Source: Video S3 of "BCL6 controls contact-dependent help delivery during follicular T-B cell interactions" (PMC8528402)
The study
The authors ask what the transcription repressor BCL6 does in helper T cells once they are inside lymph node follicles, using intravital imaging in mice to compare T cells with one or two intact Bcl6 alleles as they meet B cells that recognise the same immunising antigen.

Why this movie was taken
It is the control comparison, in which both T cell populations are Bcl6+/+ and differ only in colour. CFP-expressing (blue) and dsRed-expressing (red) OT-II T cells, specific for an ovalbumin peptide, and GFP-expressing (green) MD4 B cells, specific for hen egg lysozyme, were transferred into B6 mice, which were then immunised with HEL-OVA. A follicle of the draining lymph node was imaged by intravital two-photon microscopy 96 h after immunisation. The sequence is played twice, each time after a text card (A, then B); in the second playback arrowheads mark representative T-B cell contacts. Scale bar 20 µm. Frame interval and total duration are not stated.

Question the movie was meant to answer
How do the blue and the red T cells contact the green B cells, for how long and over how much of their surface?

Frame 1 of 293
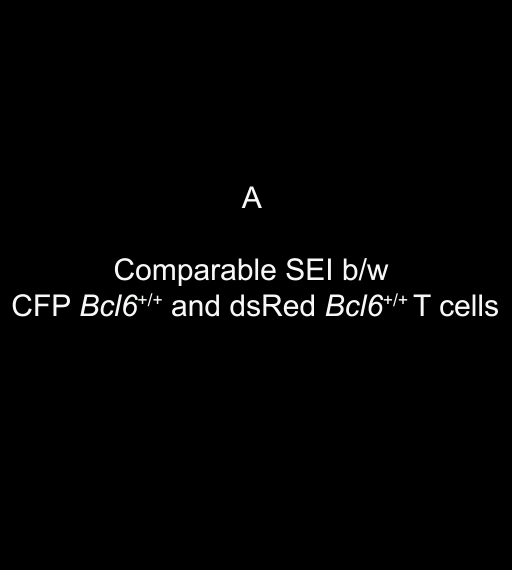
The system is cognate help inside a lymph node follicle. After HEL-OVA immunisation, MD4 B cells can capture the antigen through their HEL-specific receptor and present its ovalbumin peptide on MHC class II, which OT-II T cells recognise. From other work, follicular helper T cells deliver help such as CD40L through direct contact, and ICOS promotes broad, entangled T-B contacts (PMC6104813). SAP-dependent signalling sustains T-B adhesion (PMC4880187). BCL6 is needed for the follicular helper programme; whether its dose also shapes contact once T cells are in the follicle is the study's question.

Here both T cell populations carry two intact Bcl6 alleles, so CFP and dsRed only mark which population a cell came from. Any difference in contact duration or area would point to the reporter, the transfer or chance sampling, and so sets the baseline for the one-allele comparison.

No cells are visible yet: this is a title card. It announces "comparable SEI", undefined here but probably a name for spatially extensive T-B contact. That is the authors' conclusion, still to be checked against the cells' behaviour.

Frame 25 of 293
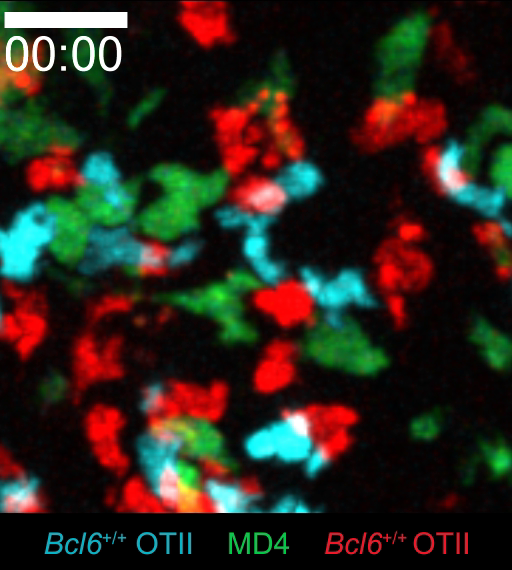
Both OT-II populations have reached the same part of the follicle and already lie against MD4 B cells, so cognate partners are within reach of each other when the clock starts at 00:00. CFP T cells border a cluster of B cells, and one touches the upper side of a large, elongated B cell; dsRed T cells abut others, including the end of a long B cell. A mixed group holds both kinds of T cell around MD4 cells, so the two populations probably compete for the same partners. Other T cells touch no visible B cell.

Many T and B cells are elongated or lobed, which suggests crawling, though one time point cannot show it. The dark spaces are probably packed with unlabelled host cells, mostly follicular B cells.

Where markers overlap, cells may simply be stacked in depth, so overlap alone does not prove membrane contact. Contact duration cannot be judged yet.

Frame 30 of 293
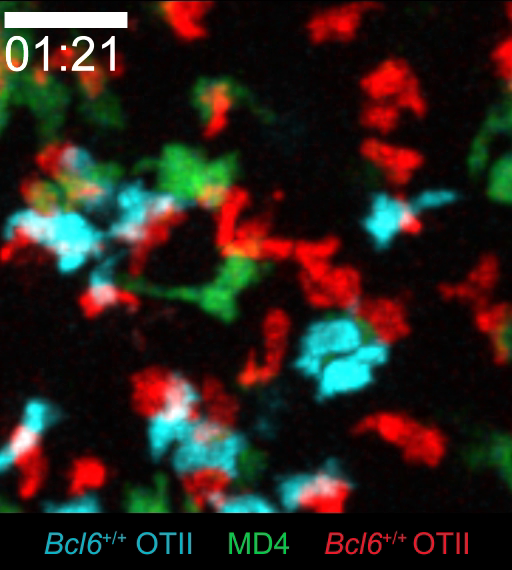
The OT-II T cells are crawling, as their shapes had suggested: if the clock is minutes:seconds, many move about a cell length within 80 s. The CFP T cell touching the large B cell spreads across it. A second CFP T cell leaves its dsRed neighbour, stretches, trails a tail and arrives by 01:21, covering about 15 µm, mostly in the last 40 s. Together they hide nearly all of that B cell in this view, though some of the overlap may be depth.

Contacts elsewhere are briefer: a CFP T cell appears to slide along the underside of another B cell and is moving off within about a minute, while dsRed T cells meet the upper arm of the branched B cell, whose own body barely shifts. Rapid actin-driven crawling probably lets T cells sample several partners, with TCR and adhesion signals widening some contacts. Both populations make contacts, but one broad CFP example cannot establish a difference.

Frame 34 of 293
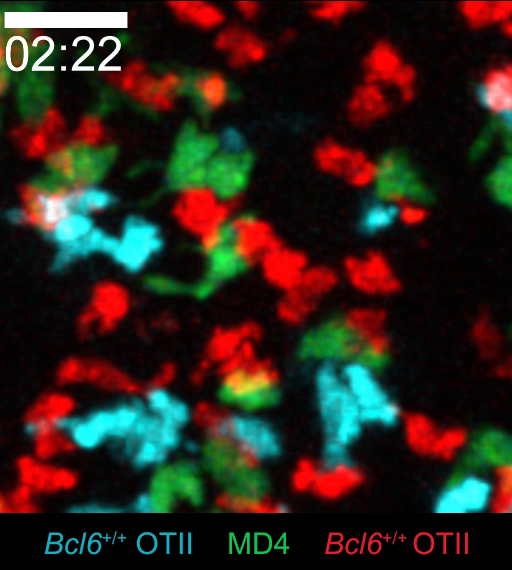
The broad CFP engagement ends without a lasting pair: by 02:22 both CFP T cells have pulled down off the large B cell, which reappears beneath them, and only their stretched upper ends still lie near it. Extensive coverage thus lasted about two minutes or less, while a dsRed T cell stays on the B cell's opposite shoulder throughout. Crawling traction probably overcame adhesion here, as expected if T cells deliver help in short bouts.

dsRed T cells now make broad contacts too. One lies against a B cell coming into view, their overlap widening from roughly 4 to 8 µm in 40 s; the T cell may be spreading, or the B cell may be rising into the imaged volume. On the branched B cell, one dsRed T cell keeps its hold on the upper arm while another reaches the other side by 02:22, so one B cell can engage two helpers. Broad contact is therefore not peculiar to CFP cells, consistent with matched populations, though these few pairs do not measure equivalence.

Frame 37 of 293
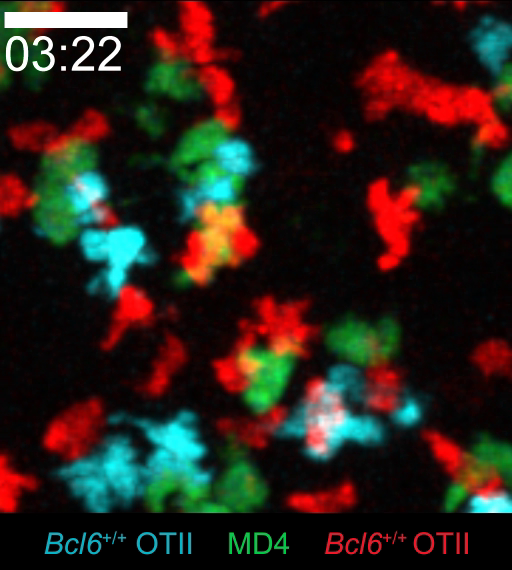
The dsRed T cells now make the broadest engagement in view, while a CFP T cell makes a new one nearby. Over the minute, dsRed T cells on both sides of the branched B cell extend along it until overlap covers nearly all its body, and its long lower arm disappears from view. The B cell may have rounded up, or shifted in depth. Just above, the CFP T cell emerging at the edge of the B cell pair brightens as it probably moves into the imaged volume, then reaches across the lower B cell.

Other contacts turn over. The wide dsRed overlap seen at 02:22 shrinks to one flank as more of that B cell appears, and a second dsRed T cell crawls in and touches its top by 03:22. On the large B cell, the dsRed signal slides from the shoulder to below, while CFP cells keep only edge contact. Both populations thus alternate spreading with release, as expected if crawling competes with antigen- and adhesion-driven attachment.

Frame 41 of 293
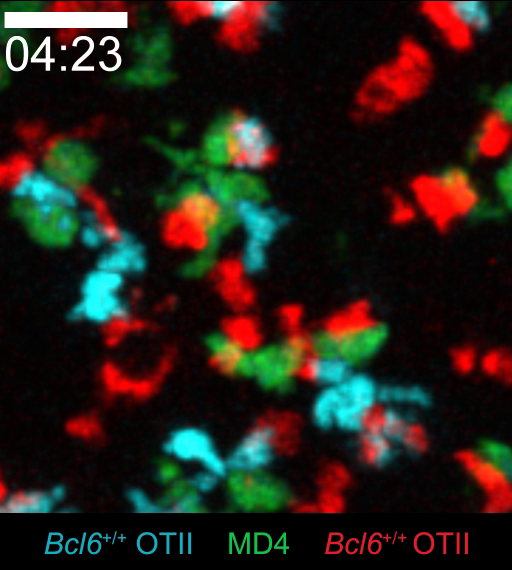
Release and re-engagement now happen side by side in both populations. On the branched B cell, the near-complete dsRed cover breaks up within the minute: one dsRed T cell keeps a broad patch on one flank while the body and lower arm reappear, so the arm was probably hidden or out of depth, not lost. On the B cell pair above, the CFP signal separates into two: one T cell trails off the side while the other stays on the upper B cell, where dsRed joins it by 04:23.

Below, a dsRed T cell stretches between two neighbouring B cells. By 04:23 dsRed signal caps about 8 µm of the second, which is the large B cell that CFP cells had covered, while contacts persist on the first and a CFP T cell touches the large cell's underside. One dsRed helper may be switching partners, or two may lie end to end. On the left, a CFP T cell pushes between two rounded, apposed B cells, extending from their edge across the junction.

A dsRed T cell, or several, curves around a dark gap about 8 µm wide, probably an unlabelled host cell, so wrapping alone need not mark contact with MD4 cells.

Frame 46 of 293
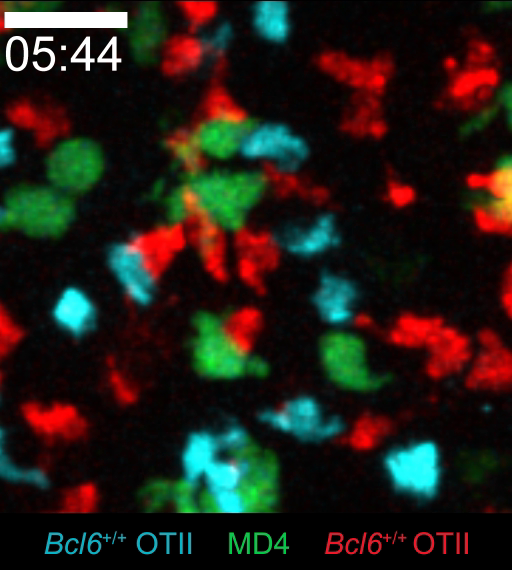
Individual MD4 B cells are losing some helpers and gaining others, so contact is being redistributed in both populations. The B cell capped by dsRed at 04:23 loses a CFP contact from its underside by 05:24. Its dsRed cap slides to one corner, thins to a tip and separates by 05:44, leaving the B cell ovoid with a short tail. The CFP T cell between the two apposed B cells also withdraws, leaving both nearly bare.

Meanwhile another CFP T cell pushes between B cells lower down and spreads broadly over them, holding from about 05:04 to 05:44. On the branched B cell, one dsRed T cell slides off as another extends onto it. The upper B cell keeps CFP on one flank while dsRed arrives on top.

Not every contact turns over quickly: dsRed remains in the notch of the neighbouring B cell throughout the 80 s, though successive cells could maintain it. Antigen and adhesion signals probably prolong some contacts, while crawling ends others.

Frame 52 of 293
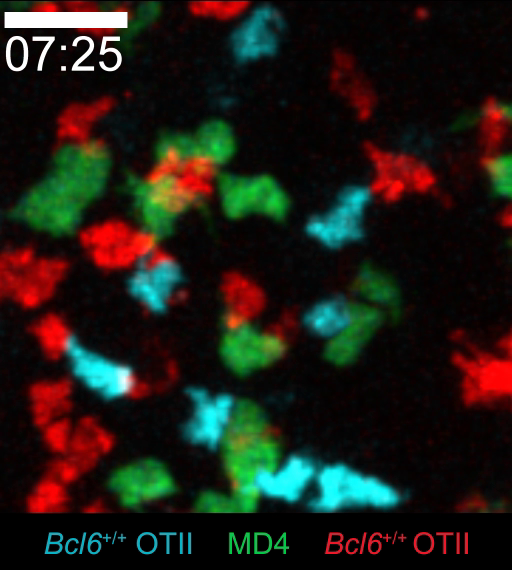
Some pairs now outlast the general turnover, in a way that depends on the pair rather than on the T cell population. dsRed signal stays on the notched B cell for all 100 s. It has been on this B cell since 01:41, nearly six minutes, but more than one T cell took part before about 04:43; the present helper has probably held on for three minutes. Its contact shifts from the notch onto a flank and back to the top, so it probably keeps crawling while attached. The neighbouring B cell, bare at 05:44, gains a CFP T cell by 06:04 that still holds its side at 07:25, with modest overlap.

Broad cover remains brief: CFP cells over the lower B cells retreat to opposite edges by 07:05. On the branched B cell, which had merged in outline with the B cell above it, dsRed spreads again, then a lobe comes away bare by 07:25, so the joined signal was probably two apposed B cells.

Away from MD4 cells, a compact CFP T cell stretches between dsRed T cells, and another CFP–dsRed T cell pair stays together throughout. Crowding could explain both, so persistent proximity alone does not prove cognate adhesion.

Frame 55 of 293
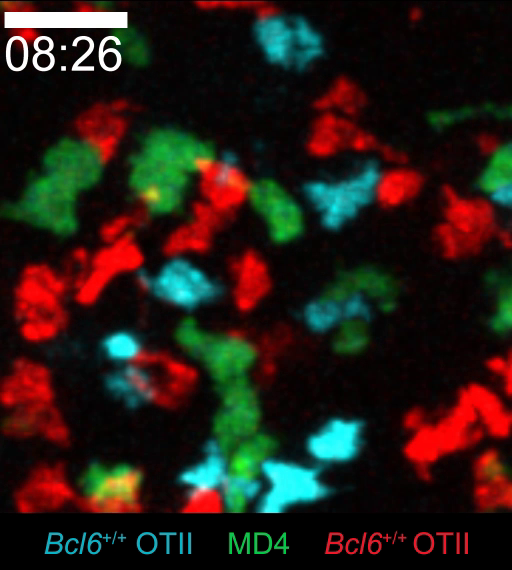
One long dsRed attachment now ends, while CFP T cells hold their B cells and a new dsRed contact grows. The dsRed T cell on top of the notched B cell still touches it at 07:46 but has let go by 08:26, so that helper probably stayed about three and a half minutes, and dsRed signal had been on this B cell for about six. The B cell is not quite left alone: a dimmer dsRed T cell lies against its flank until about 08:06. It stretches toward its upper left, probably crawling itself.

On the "branched" B cell, broad dsRed cover slides off to one flank, baring most of the body; the T cell now spans the gap to the neighbouring B cell, possibly switching partners. Lower down, a B cell bare at 07:25 gains dsRed at its underside, which spreads over about half of it by 08:26.

One CFP T cell stretches and slides along the lower B cells without letting go. Another stays on the right-hand pair, over two minutes after arriving, and spreads between them. Away from MD4 cells, a dsRed T cell closes into a ring about 8 µm across around a dark centre. Neither population monopolises long or broad contacts, consistent with equal BCL6.

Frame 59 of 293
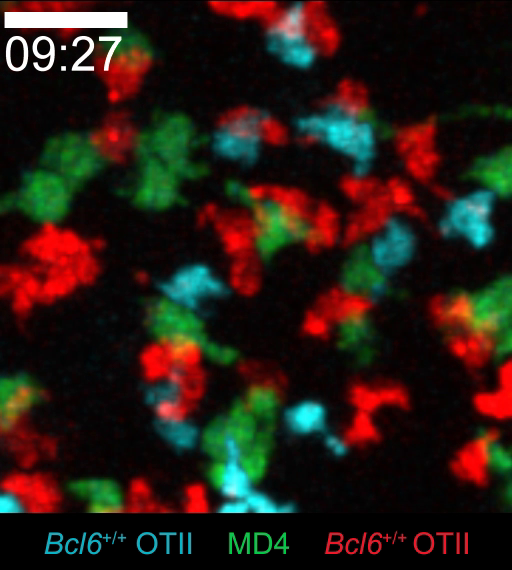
Partner exchange now runs on both sides: T cells swap B cells, and B cells move toward new T cells. On the right-hand pair the CFP T cell slides from between the B cells to the upper flank while a dsRed T cell crawls in, touches them by 09:07 and spreads across the vacated gap by 09:27. The CFP cell still has edge contact, over three minutes after arriving, close to the longest dsRed attachment.

The dsRed T cell spanning two B cells probably completes a switch: it releases the larger one, and dsRed then arches over the smaller. The lower B cell column separates; its upper cell moves away, trailing a tail, and ends between a CFP T cell above and dsRed below. The remaining cell receives a thin CFP extension.

The dsRed cover at lower left has already receded. One pair serving both populations fits shared competition for partners, though it does not measure equal contact.

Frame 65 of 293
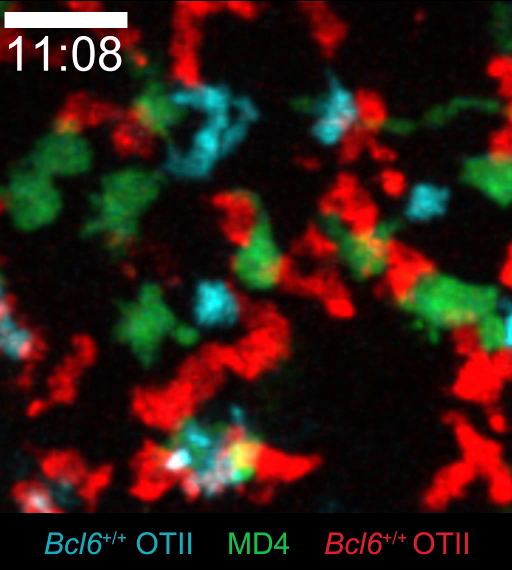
Several helpers now converge on the same B cells, while neighbouring B cells lose theirs. In the lower group the CFP extension withdraws by 09:47. One B cell crawls off, drawing out a thin tail, then fades, probably leaving the imaged depth. CFP and dsRed T cells gather around those left, and a dsRed T cell travels about 12 µm in a minute to meet the small, bright B cell by 10:48 and overlap it by 11:08. Both populations now share this cluster, though stacking in depth probably adds to the overlap.

On the right-hand pair, the CFP T cell departs by about 10:28, after roughly four minutes. dsRed cover broadens, peaks near 10:48, then shrinks. The B cell between two helpers is bare by 11:08, while the smaller central B cell sheds its dsRed arch but keeps flank contact.

Away from MD4 cells, two CFP T cells meet and curve around dark spaces, as dsRed cells did earlier, so this shape belongs to neither population.

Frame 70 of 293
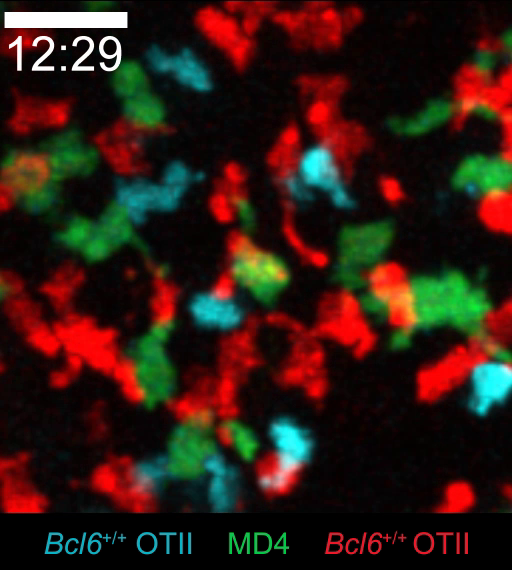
The lower cluster disperses as its helpers let go of their B cells, showing that convergence does not itself produce stable pairs. The CFP signal over the larger B cell is broad at 11:49, shrinks to a central spot by 12:09 and is gone by 12:29; that T cell probably left in depth, so part of the overlap was stacking. The small, bright B cell loses its CFP neighbour by 12:09 and most of its dsRed cover by 12:29.

Just above, a bare B cell extends down to dsRed T cells, which cup its lower end by 11:49 and retreat to one flank by 12:29. It also extends an arm toward a compact CFP T cell, then withdraws it, so the B cell is probably probing too.

dsRed persists on the central B cell and at the end of the large right-hand one, while another dsRed T cell newly overlaps the left-hand pair from 11:49. The two curved CFP T cells separate, and one reaches an elongated B cell. Contact length still varies from pair to pair.

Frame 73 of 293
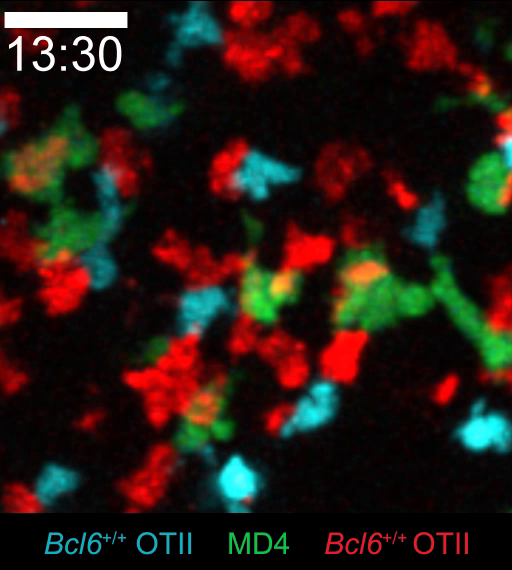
MD4 B cells again engage helpers from both populations, and individual pairs change how much surface they share within a minute. On the left, the CFP T cell overlaps its elongated B cell at 12:49, slides to the flank and stretches along it, while dsRed signal arrives on the lower side by 13:30. In the lower group, dsRed T cells spread over the top of one B cell and keep that cover, whereas the CFP T cell beneath it brightens, rounds up and separates. The B cell just above them is nearly lost behind dsRed by 13:30; its dimming suggests that it is also leaving the imaged depth.

On the right, dsRed bridges two B cells, then shrinks to one patch as the outer B cell stretches to about 20 µm. That B cell's crawling may have helped break the contact, so T cell adhesion alone need not set duration. A stretched dsRed T cell also crawls down and overlaps the central B cell as earlier dsRed cover shifts away.

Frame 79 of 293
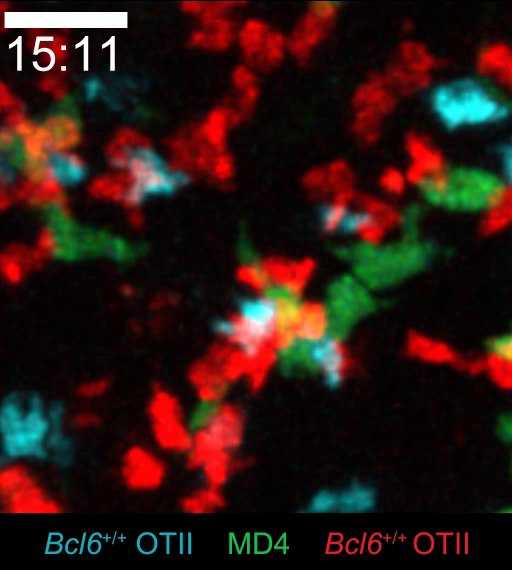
The central MD4 B cell becomes the hub of a mixed group of helpers. A CFP T cell below it crawls upward, dragging a narrow tail, reaches the junction with the neighbouring B cell by about 14:31 and is still at the hub's lower edge at 15:11. A second CFP T cell presses on the other flank while dsRed T cells cover the top and much of the body. Both populations thus engage the same partner, probably competing for its surface, although CFP–dsRed overlap shows that cells are also stacked in depth.

The neighbouring large B cell loses its dsRed cover and stretches away; by 15:11 a dark seam separates two bodies. These are probably two apposed B cells, although a recent division cannot be excluded.

On the left, a CFP T cell hands its B cell over to dsRed: it leaves after about 13:50 while dsRed overlaps much of that B cell until about 14:31, then dsRed retreats to one end, leaving a largely bare cell with a tapering extension. The CFP cell reaches the B cells above by 14:51, where dsRed overlap lasts all 100 s. In the lower group, dsRed persists along an elongated B cell until 14:51, then only a sliver of that B cell remains visible.

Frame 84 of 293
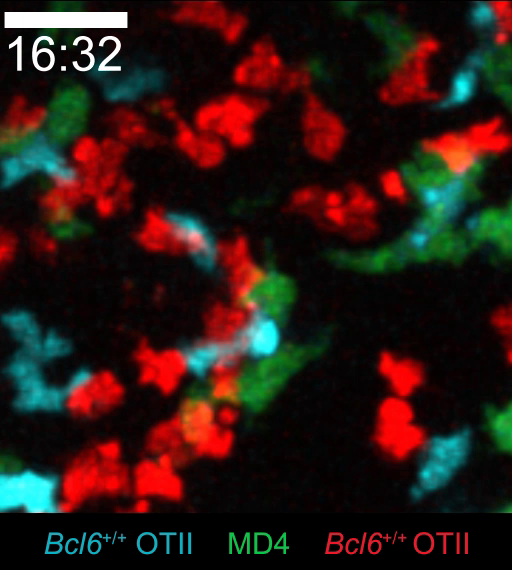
The central hub splits into two B cells, and a CFP T cell stays at their junction. The CFP cell on the left flank becomes compact by 15:52, then lies between the separating B cells. By 16:32 CFP signal stretches about 15 µm, from a bright front at the B cells to a thin tail, probably one crawling helper, though two could lie end to end. Meanwhile dsRed cover shrinks to the upper B cell's flank.

The lower B cell trails an arm toward the large B cell to the right. It may be the body beyond the earlier seam, now crawling away, which fits two independent cells but does not exclude division.

On the right, a CFP T cell reaches the upper B cell by 15:31, overlaps it and stretches down toward the next, while dsRed spreads across its top. On the left, dsRed largely leaves an oval B cell as CFP holds its base. Again, both populations combine sustained contact with changing surface engagement.

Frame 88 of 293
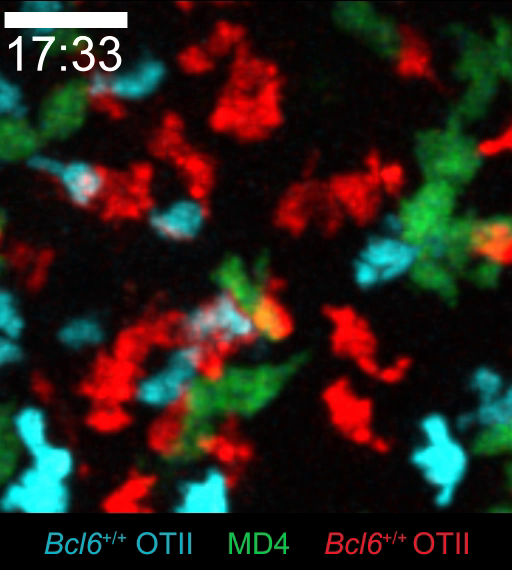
Helpers let go of B cell bodies but keep hold at their edges, and the stretched CFP "helper" of the last note now resolves into two T cells. By 17:33 one CFP T cell abuts the upper B cell and the other the left end of the lower one, so the separating hub B cells each keep a CFP partner. dsRed contact on the upper B cell shifts from its flank to a compact patch at its lower end, while broad dsRed overlap on the lower B cell shrinks after 17:13.

On the right, the CFP T cell slides down off the B cells and rounds up at their edge, two minutes after arriving. The dsRed cover on top withdraws within about 40 s, the long B cell arm retracts, and new dsRed overlap appears at the outer end. On the left, a CFP T cell crawls off the oval B cell's base, trailing a thin tail.

Retained edge contacts probably reflect adhesion yielding gradually to crawling, again in both populations.

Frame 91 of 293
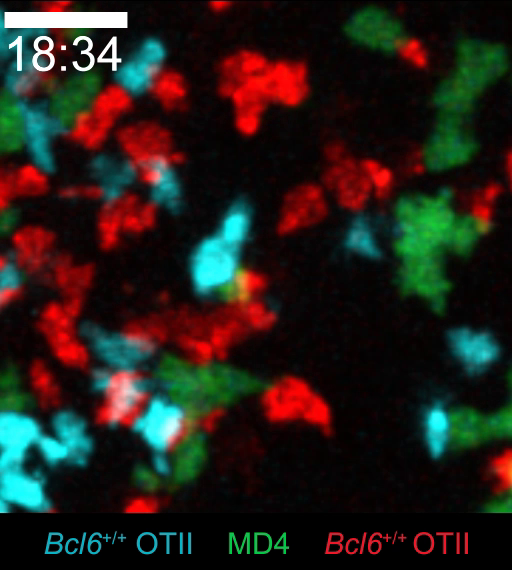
Contacts pass between helpers on both hub B cells, and this time a CFP T cell makes the broad one. It spreads up the left flank of the upper B cell, becomes spiky by 18:13 and stretches by 18:34, when only a sliver of B cell remains visible beside dsRed. The B cell may be partly covered, leaving the imaged depth, or both.

On the lower B cell, the CFP T cell at the left end slides away while a brighter one crawls about 15 µm up from below and reaches that side by 18:34. A dsRed T cell meets the B cell's opposite tip, so one B cell again engages both populations.

On the right, the B cell chain parts. The CFP T cell spreads briefly at its edge, then separates by 18:34; broad dsRed overlap lasts to about 17:53, then shrinks to a tip. Smaller end-on contacts are still in place at 18:34: dsRed at one B cell above, and CFP at another below from about 17:53. A small contact can therefore persist while a broad one nearby shrinks, in either population, though one minute is too short to show that small contacts last longer.

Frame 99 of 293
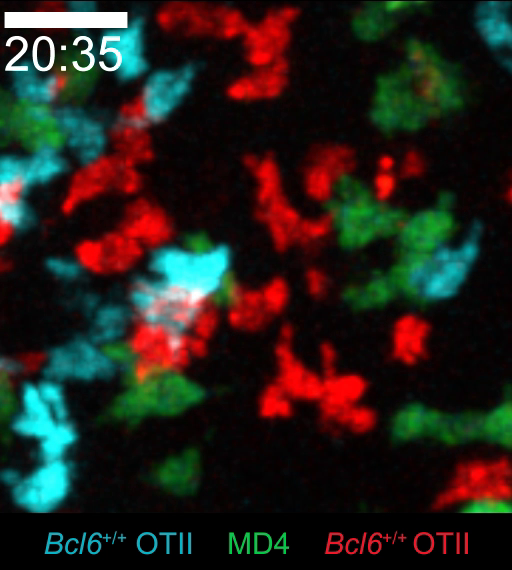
A CFP T cell and a dsRed T cell hold the upper hub B cell together, showing that shared access can last. CFP signal stays across it throughout, now about three minutes after it was first clearly seen there, while dsRed persists at its lower end until at least 19:55. The B cell reappears beneath CFP by 19:14, so its near-disappearance was probably mainly cover rather than lasting loss in depth.

Contact on the lower hub B cell passes from CFP to dsRed: the CFP T cell climbs off its upper edge, leaving dsRed there by 20:35. A second B cell below it pulls away.

On the right, the dsRed T cell that had held the end of one B cell crosses onto its neighbour by 19:34, probably switching partners. Below, a bare B cell extends lobes, and a CFP T cell crawls about 15 µm to overlap it by 20:35, as dsRed meets its other side. At the lower corner, a dsRed T cell spreads over another B cell. Both populations again sustain, exchange and initiate contacts.

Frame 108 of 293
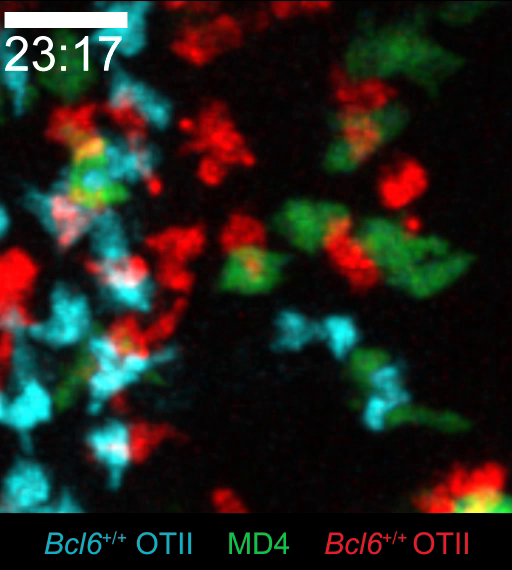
Partner exchange now runs in both directions between the two populations. The CFP T cell that had held the upper hub B cell lets go after about three and a half minutes: that B cell emerges beside it at 21:16, and the bright CFP cell crawls about 10 µm down to the lower hub B cell by 21:56. It then spreads across the middle as dsRed covers the top, leaving little of the B cell visible by 23:17. The freed upper B cell gains a dsRed T cell, which abuts it at 21:36, overlaps broadly at 22:57 and already shows less cover at 23:17.

On the right, the CFP T cell slides off its B cells, trailing a tail by 21:56, while dsRed spreads at their junction. Below, dsRed overlaps a B cell at 21:16, withdraws within a minute, and CFP replaces it by 23:17, perhaps partly arriving in depth.

The dsRed contact at the lower corner lasts throughout, so such turnover is not universal. These reciprocal swaps fit helpers sampling a shared pool of partners, with equal BCL6.

